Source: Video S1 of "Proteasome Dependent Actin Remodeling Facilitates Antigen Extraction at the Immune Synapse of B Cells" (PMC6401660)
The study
The authors use mouse B cells, mainly the IIA1.6 lymphoma line, activated through the B cell receptor by ligand fixed on beads or glass, and ask whether blocking the proteasome (drugs MG-132 or Epoxomicin) affects the immune synapse, the contact a B cell makes with surface-bound antigen.

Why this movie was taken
It is the untreated control, to be compared with an MG-132-treated cell in Video S2. A live IIA1.6 cell expressing LifeAct-mCherry (labels F-actin; shown in grey, brighter means more signal) was plated on glass coated with B cell receptor ligand (anti-IgG) and anti-B220 antibody. Imaging is TIRF, which shows only the part of the cell close to the glass; 100x objective, 37°C. Single panel, 121 frames, no printed clock or scale bar. Timing is unsure: the methods say 15 s per frame for 30 min, a figure legend says 10 s per frame for 20 min, and the frame count fits either. Pixel size is not given.

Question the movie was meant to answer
How do F-actin at the glass surface and the cell's contact area behave over time in an untreated B cell on antigen-coated glass?

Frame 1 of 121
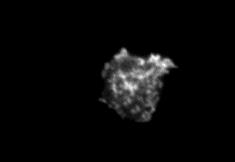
The B cell has already attached to the antigen-coated glass and built an F-actin-rich contact, so the movie opens on an early immune synapse rather than on first touch. In B cells generally, anti-IgG engages the B cell receptor, and its signalling drives Arp2/3-dependent branched actin at the margin. This pushes the membrane outward so more receptors meet antigen; later, actin clears from the centre and the contact contracts, gathering antigen inward. Anti-B220 should add adhesion to the glass. Proteasomes degrade ubiquitinated proteins, probably including regulators of actin nucleation, and this untreated cell shows how far spreading proceeds while they work.

LifeAct-mCherry reports F-actin within roughly 100–200 nm of the glass. The footprint is compact and irregular, and actin is not yet sorted into a peripheral ring around a cleared centre: bright patches and short bands cross the middle, among many small puncta that may be actin foci or the tips of microvilli pressed on the glass. The margin is uneven. Dense, ruffle-like lobes project along one side, probably sites of active polymerization, while the opposite edge is dimmer and smoother, with one short spike beside it. This suggests patchy, asymmetric protrusion, although one frame cannot show whether any edge is advancing or retracting.

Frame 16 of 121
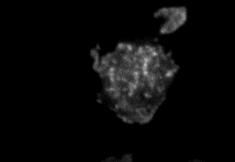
The B cell is spreading over the antigen by extending its margin unevenly, adding about a third to its contact area. The two dense ruffles broadened first, and the notch between them then filled. One ruffle flattened into a rounded, lamella-like sheet with a thin actin rim and dimmer interior, and the adjacent flank moved outward. This fits branched-actin polymerization pushing membrane onto new ligand, and supports the earlier reading of the ruffles as protrusive sites. The opposite edge barely advanced. The sheet's rim later broke into small spikes, while a narrow, curled protrusion appeared on another flank, so protrusion is shifting between sites.

Inside the contact, the bright patches gave way to finer puncta and short streaks, suggesting filament turnover and rearrangement, but the centre has not cleared. Total LifeAct signal in the main contact fell by about a third by frames 12-14, then returned to near its starting level by frame 16 over the larger area. This reversal points to cortical actin thinning and then rebuilding, and argues against photobleaching as the main cause.

A separate actin-rich contact appeared nearby at frames 3-4 and enlarged, with faint ones emerging farther away; these are probably neighbouring cells beginning to spread.

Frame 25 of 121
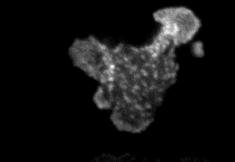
The B cell is now spreading through several separate lamellae instead of one even front. The curled protrusion unfolds into a broad, fairly uniform sheet and a smaller lobe swells on the same flank. The lower margin, quiet until now, pushes out a lobe that briefly concentrates actin at its tip near frame 19, then widens and advances. The opposite flank hardly moves. Local Arp2/3-driven branching downstream of the B cell receptor would probably produce such sheets, adding contact area at each site.

The detached contact brightens and enlarges. A punctum in the gap becomes a thin neck, then a wide actin-rich bridge to the main footprint. I earlier called this contact a neighbouring cell; it is more likely a protrusion of the same cell that touched down ahead of its base, although two cells meeting remains possible. Another small patch lands beside it and grows, perhaps the same way.

Dense actin marks the bases of the two largest lobes, perhaps where lamellar flow meets the cell body. The central bands have broken into scattered foci, without central clearing. LifeAct signal keeps rising well above its opening level, so the early dimming was not lasting bleaching.

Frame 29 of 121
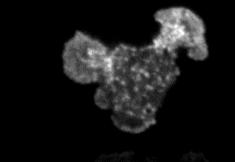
The B cell is adding antigen contact at its two most active lamellae while the rest of the margin nearly holds still. Over about 40–60 s, the flank lamella broadens from an oblong into a rounded sheet. Dense actin stays at its neck, then bright patches and bands appear inside the sheet, perhaps from new nucleation or from folds pressed onto the glass.

The small satellite contact brightens, gains a thin link to the bridged sheet, then fuses with it. This repeats the earlier touch-down-then-join sequence and strengthens the view that these outposts are protrusions of one cell, filling in the membrane gap as they adhere.

The lower lobe keeps its edge but loses interior actin, leaving a thin rim and a dim band behind it. Its polymerization is probably now confined to the margin or balanced by retrograde flow. The central foci rearrange from frame to frame, indicating rapid actin turnover, yet the synapse centre remains uncleared and the contact is not contracting.

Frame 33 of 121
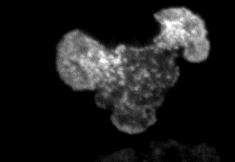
The B cell keeps enlarging its antigen contact, mainly through the flank lamella, whose outer edge advances while its actin-rich zone extends back into the contact. The dense band at its neck breaks up within one frame, 10–15 s. Bright foci then spread inward, bounded by an arc of puncta well inside the old neck, and the neck widens. Lamellar actin carried inward by retrograde flow could produce this, as could a wave of new nucleation. The quick loss of the band suggests it was a transient assembly, not a fixed lamella–body boundary.

A small actin-rich ruffle also forms at the margin near this inner zone. The bridged sheet changes less: its fused satellite widens and becomes more continuous with it. The lower lobe regains interior foci while its edge hardly moves, so actin turnover there is not producing net protrusion.

The central foci persist, without clearing or contraction. The faint contacts farther away expand, and a new patch lands between them and links to one by frame 33, so they are probably parts of a single neighbouring cell. That neighbour's LifeAct signal is less than a tenth of the bridged sheet's, whereas the flank lamella is nearly as bright as the sheet; this modestly favours the sheet belonging to this cell.

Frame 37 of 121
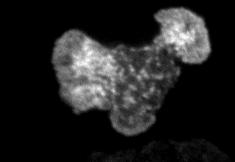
The B cell is now closing the notch between its flank lamella and the small lobe below it, gaining antigen contact in one fast burst. A faint wisp at the lamella's edge is followed by a pointed, actin-bearing wedge almost separate from the main contact. One frame later dense actin joins the wedge to both neighbours, and by the next it is a broad sheet merged with the lamella, all within about 30–45 s. A membrane fold touching down at its tip, then zippering onto ligand as branched actin fills it, would explain this order and repeats the satellite's touch-down-then-join pattern. Curved bands mark the seam, perhaps compressed actin arcs or folds.

The flank lamella's inner actin gathers into a compact zone, then spreads again, while the small ruffle fades, so these assemblies are short-lived. The satellite is now absorbed into a smooth-edged sheet. The lower lobe's interior refills with little edge advance. Central foci coarsen into patches and short bands; the centre is dimmer than the lamellae, but it has not cleared and the contact is still growing.

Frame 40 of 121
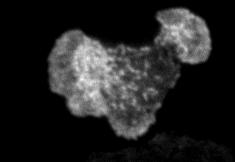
The B cell is joining its flank lamella to the filled notch, and contact area is still growing, but two steps remain between these lobes and the lower lobe. The seam bands between the flank lamella and the filled notch vanish within one frame, so they were transient folds or actin arcs. The flank edge then moves outward as a dim, even sheet ahead of a dense inner actin zone. Probably new branched actin drives the thin front, while retrograde flow or fresh nucleation builds the network behind it.

A small point on the lower margin broadens into a lobe. Actin concentrates at its base at frame 39 and disperses one frame later, while the recess toward the lower lobe narrows without closing, suggesting a brief assembly burst that helps membrane spread onto ligand. The lower lobe, nearly static before, now brightens at its rim and advances slightly with a jagged edge, toward the dim neighbouring cell. That neighbour's separate contacts have merged into one continuous sheet.

The bridged sheet loses its dense core to a looser mesh while its edge holds, so turnover there is not producing protrusion. The body dims beside it, perhaps local actin depletion, but foci persist elsewhere and the centre has not cleared.

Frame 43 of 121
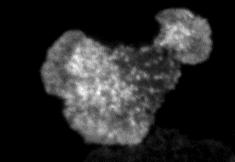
The B cell has merged its small lower lobe and the older lower lobe into one continuous front, gaining antigen contact within 20-30 s. The recess between them shallows in one frame and is gone by the next.

As it forms, this front runs into the dim neighbouring cell. The lower lobe's tip meets the neighbour's edge at about frames 40-42, and the lower front then advances only slightly. The meeting may be what limits it, by physical obstruction or by a lack of free ligand beneath the neighbour, although the movie shows only that the two coincide.

A dense actin patch forms behind the front as the recess closes, then disperses within one frame into a mesh of foci reaching deeper into the body. This fits rapid branched nucleation followed by turnover or retrograde flow, though new nucleation in the body could look the same. The flank lamella again pushes out a thin, dim sheet ahead of its dense zone.

Thin streaks briefly cross the dim far side of the body and break into puncta, perhaps short-lived bundles or aligned foci. That side's edge and the bridged sheet's outline barely move, despite actin rearranging inside the sheet. Actin is polarized toward the advancing side, without a cleared centre ringed by actin.

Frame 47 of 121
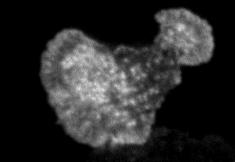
The B cell joins its flank lamella and lower front into one convex front, adding antigen contact at the last deep step on this side. The lower front first extends a pointed tip beside the step, briefly sharpening the notch. The gap then mostly fills in one frame and closes by the next, leaving a tiny spike, all within 20–30 s. Local actin assembly at the tip, with membrane adhering sideways onto ligand, would explain this order.

Where the lower front abuts the neighbouring cell, it straightens and stops advancing from about frame 44, and a bright actin band builds along that border. Polymerization probably continues there without net protrusion, because the neighbour obstructs the edge or retrograde flow matches assembly.

As the front spreads, actin in the lower lobe thins behind its free edge, while a denser zone persists farther inside. A similar dim band separates the flank lamella's margin from its inner actin. This layering probably reflects edge polymerization coupled to a separate inner network, though local nucleation could maintain both. The bridged sheet's dense core loosens with little edge change. Foci on the far side keep rearranging, and the inner contact remains actin-rich, with neither central clearing nor contraction.

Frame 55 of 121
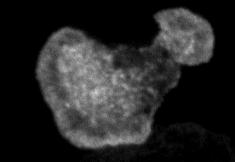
The B cell has shifted from closing gaps to organizing its merged front into layers, and contact area grows by only 1-2%. Over about 80-120 s, the dim band behind the flank lamella's margin extends around the lower front, leaving an actin-rich rim, a depleted arc and a dense inner network. The arc appears early in the lower lobe and persists for the rest of this interval, longer than the earlier actin bands. Probably Arp2/3 nucleation is concentrating at the edge while filaments behind it disassemble or flow inward. The lower rim brightens most where it faces the neighbouring cell, without advancing, then evens out along the front.

The join between flank and lower front reopens as a shallow step, then smooths away, so membrane at such joins is not yet stably adhered.

Inside, the coarse foci become less distinct; slow loss of focus softens fine detail, so this need not be a real change to a finer mesh. The far side loses many puncta and a dark patch opens near its margin, from actin loss or membrane lifting off the glass. This clearing is off-centre; the inner contact remains actin-rich and is not contracting. The bridged sheet also dims behind its rim, with its outline nearly fixed.

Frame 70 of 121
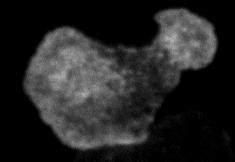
The B cell resumes spreading at its flank lamella, gaining about 9% more contact, while actin thins across the far half of the body, so the synapse is becoming more polarized. The flank edge is nearly still at first, then bulges outward within about 30-45 s, leaving a step beside the lower front. Within another 20-30 s the step smooths into a pointed corner, which later advances and rounds. Localized branched nucleation, with membrane then adhering sideways onto ligand, would explain this order.

The depleted arc breaks up as the flank advances and largely fills there, so the layering is temporary. Meanwhile the stretch of lower rim facing the neighbouring cell brightens strongly, then fades without advancing; polymerization there may be balanced by retrograde flow or obstructed by the neighbour. The neighbour itself loses most of its faint F-actin signal.

The off-centre dark patch regains some puncta but becomes part of a broader dim zone. The bridged sheet brightens over the same interval, so bleaching is not the cause; F-actin loss is likely, although LifeAct alone cannot exclude membrane lifting slightly from the glass. The far edge stays in place, without contraction or a centred cleared zone. The bridged sheet rebuilds a dense core near its neck and extends slightly.

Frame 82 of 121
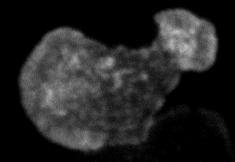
The B cell is still gaining a little antigen contact as its flank lamella and lower front join into one smooth convex arc. The pointed corner rounds off first. The lower flank then bulges, leaving a step beside the lower front that fills within about 40-60 s. This repeats the earlier bulge-then-fill order, probably local branched nucleation followed by sideways adhesion.

Once the front is smooth, a narrow depleted slit opens behind the flank margin and widens within 20-30 s into a dim arc. The rim/arc/inner-network layering is therefore recurrent, perhaps returning when protrusion slows and disassembly or inward flow outpaces assembly behind the edge.

The thin bright rim on the far stretch of the lower margin disappears late, but the membrane stays down; alongside it, actin builds into a broad sheet with a blunt end. Nucleation has probably shifted there. The inner network thins, and coarse patches persist in the dim body, so F-actin is now biased toward the front margin without a cleanly cleared centre. The bridged sheet indents slightly and separates a dense core from its outer rim.

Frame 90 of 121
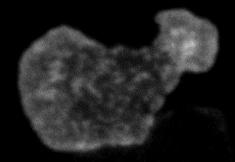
The B cell keeps advancing its flank slowly and evenly, at about the previous pace, while shifting F-actin from the interior of its synapse toward the margin. Over about 80-120 s contact area grows by about 4%, without the lobed bulges seen earlier, while the dense inner network loses about 40% of its signal and breaks into coarse patches. From about frame 87 the dim zone of the far body extends into the middle and lower contact, leaving scattered foci inside a more continuous actin-bearing edge. This is the nearest approach yet to a peripheral ring, probably from filament disassembly outpacing nucleation inside. The bridged sheet stays almost as bright, so bleaching alone does not explain it. The patches' coarseness may partly reflect blur. The clearing is still incomplete, and without contraction.

The lower margin is remodelled fastest. Actin reaches beyond the blunt-ended sheet within one frame, forms a bright band along the edge, fades, then returns as a narrow rim. The rim loss I noted at frame 82 was therefore transient, probably reflecting pulsed assembly that maintains the edge without advancing it. The flank's depleted arc also fills quickly. The bridged sheet loses its core-rim division, then regathers a compact core, with little change in outline.

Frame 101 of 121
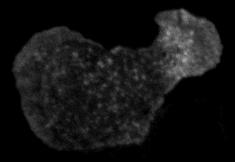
The B cell continues its slow protrusion at the flank lamella, with a small bulge as actin gathers behind it. By frame 94 actin forms a broad zone inside the flank, and over frames 94-95 the edge above it bulges slightly, leaving a shallow step that smooths within about 20-30 s. This resembles the earlier bulge-then-fill order, probably nucleation followed by sideways adhesion, and it adds only a little contact. The bridged sheet also extends slightly as its compact core disperses.

The ring-like pattern does not hold: the far lower rim nearly disappears around frames 94-95, then returns, while the membrane stays down and the interior keeps its foci.

At frame 101 the whole cell abruptly dims and sharpens, most likely a refocus after the gradual blurring since the early frames. Its fine puncta need not be new, and some earlier coarse patches were probably blurred clusters of small foci. The flank loses over 40% of its signal in this one frame but the sheet only about 20%, so part of the flank's earlier broad actin signal was probably out-of-focus light. The sheet remains richest in F-actin, with foci throughout the body and no contraction.

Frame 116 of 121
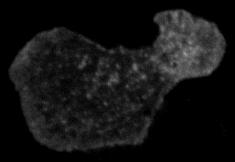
The B cell sends a transient band of F-actin inward from its flank, and later pushes out one small protrusion there. The band first appears along the lower flank margin at frame 104. Its inner boundary then moves inward by roughly a tenth of the body's width within 30-45 s, beside a depleted strip, and it breaks up by frame 109. This direction suits an inward-travelling nucleation wave or retrograde flow better than assembly in place. The edge hardly advances, so assembly there was not yet coupled to protrusion. The network behind the flank margin then thins, and between frames 113 and 116 the flank pushes out a blunt point, leaving a step beside the lower front. This is the first half of the bulge-then-fill order; the step has not closed. The gap of a minute or more between band and protrusion leaves any causal link open.

Actin patches at the far lower corner (frame 103) and farther along that margin (frame 106) are brief. The rim there fades and reforms, leaving a thin, fairly continuous actin edge around a dim body by frame 116. Foci still cluster toward the bridged sheet, so clearing is incomplete. That sheet spreads its core and extends slightly, and the contact does not contract.

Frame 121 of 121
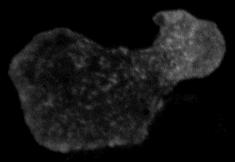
The B cell ends the movie still spread, with its last flank protrusion only partly evened out. The sharp step beside the blunt point softens at frame 117 as membrane probably adheres along its lower side, but a gentle concave shoulder remains to frame 121, so this bulge-then-fill cycle is unfinished. The outline otherwise nearly holds.

F-actin keeps turning over without matching edge movement. The bridged sheet gathers a bright core by frames 117-118, which compacts into a small cluster of foci and disperses by frame 121. On the far margin near its neck, a dense patch flares at frame 120 and largely disperses one frame later. The coarse foci in the body loosen into small puncta and short streaks.

Overall, this untreated cell gained about three-quarters of its added contact by frame 47, by extending and fusing lamellae, then added the rest slowly at the flank and bridged sheet while the front facing its neighbour stayed put. Its interior thinned inside a fluctuating actin edge, but clearing stayed incomplete and contraction never appeared. The sheet remains the actin-richest region; a second cell there is still not excluded.

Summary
The B cell extends actin-rich sheets over ligand, probably through B cell receptor signalling to Arp2/3, adding contact where membrane adheres. At frame 1 its contact is compact, actin-rich and irregular. By frame 33 (about 5–8 min, at 10 or 15 s per frame) it has extended several lamellae and joined an outlying contact by an actin bridge. By frame 47 (8–12 min) the flank and lower lobes have merged into one convex front, giving about three-quarters of the total area gain. From frames 40–44 the lower front meets a dim neighbouring cell and stops there for the rest of the movie.

Growth then continues slowly, mainly at the flank and bridged sheet, sometimes by bulges whose adjoining step fills. From about frame 55 (9–14 min) F-actin repeatedly sorts into a rim, a depleted arc and an inner network, while the far body dims. By frame 90 (15–22 min) scattered foci lie inside a fluctuating actin edge. At frame 121 (20–30 min) the cell is still spread. Focus softens gradually until an abrupt refocus at frame 101, so foci size and brightness cannot be compared directly across it.

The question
The untreated cell enlarges its contact about fivefold including the bridged sheet, or about fourfold without it: fast until about frame 47, then by roughly a further quarter, without contracting. F-actin shifts from centre to edge: the innermost zone is about 2.5 times brighter than the rim at frame 1 and about half as bright at frame 121. Foci persist, so clearing is incomplete and no stable ring forms. Other B cells on immobilized anti-IgG form a peripheral ring around a depleted centre (PMC10705906); foci throughout the synapse, with little clearing, are described on softer membrane sheets (PMC6917489). Most of the edge stays down while its actin turns over.

The movie answers clearly for spreading, but only partly for actin organization: this is one cell, without scale or certain timing, limited on one side by a neighbour. It cannot show that proteasome activity is required. The treated cell in Video S2 also spreads severalfold without contracting, but with coarser actin clumps; replicate cells are needed.

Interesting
1. Outlying contacts land first and then join (frames 4–37), and later bulges fill sideways. The cell may capture ligand by folding membrane down and zippering it. The sequence is clear, the mechanism a guess. Two-colour TIRF of membrane and F-actin, with interference reflection, would test it, with and without Arp2/3 inhibitor CK-666.

2. An actin band starts near the flank margin and spreads inward before breaking up, with hardly any edge advance (frames 104–109); depleted arcs recur (55, 82). A nucleation wave or retrograde flow could cause this. I am confident of the direction and turnover, not of the cause. Single-molecule actin speckles and Arp2/3 imaging would separate inward movement from new assembly.

3. The bridged sheet stays actin-rich while the main body thins (frames 82, 121). At frame 33 it was nearly as bright as the flank lamella and over ten times brighter than the neighbour, which modestly favours one cell. Confocal stacks with membrane and nuclear dyes would settle identity; a receptor signalling marker would test local activation.

4. The lower front halts where it meets the neighbour while its rim stays bright (frames 44–62). Obstruction or lost access to ligand could explain this; only the coincidence is seen. Isolated cells would show whether that side keeps spreading.

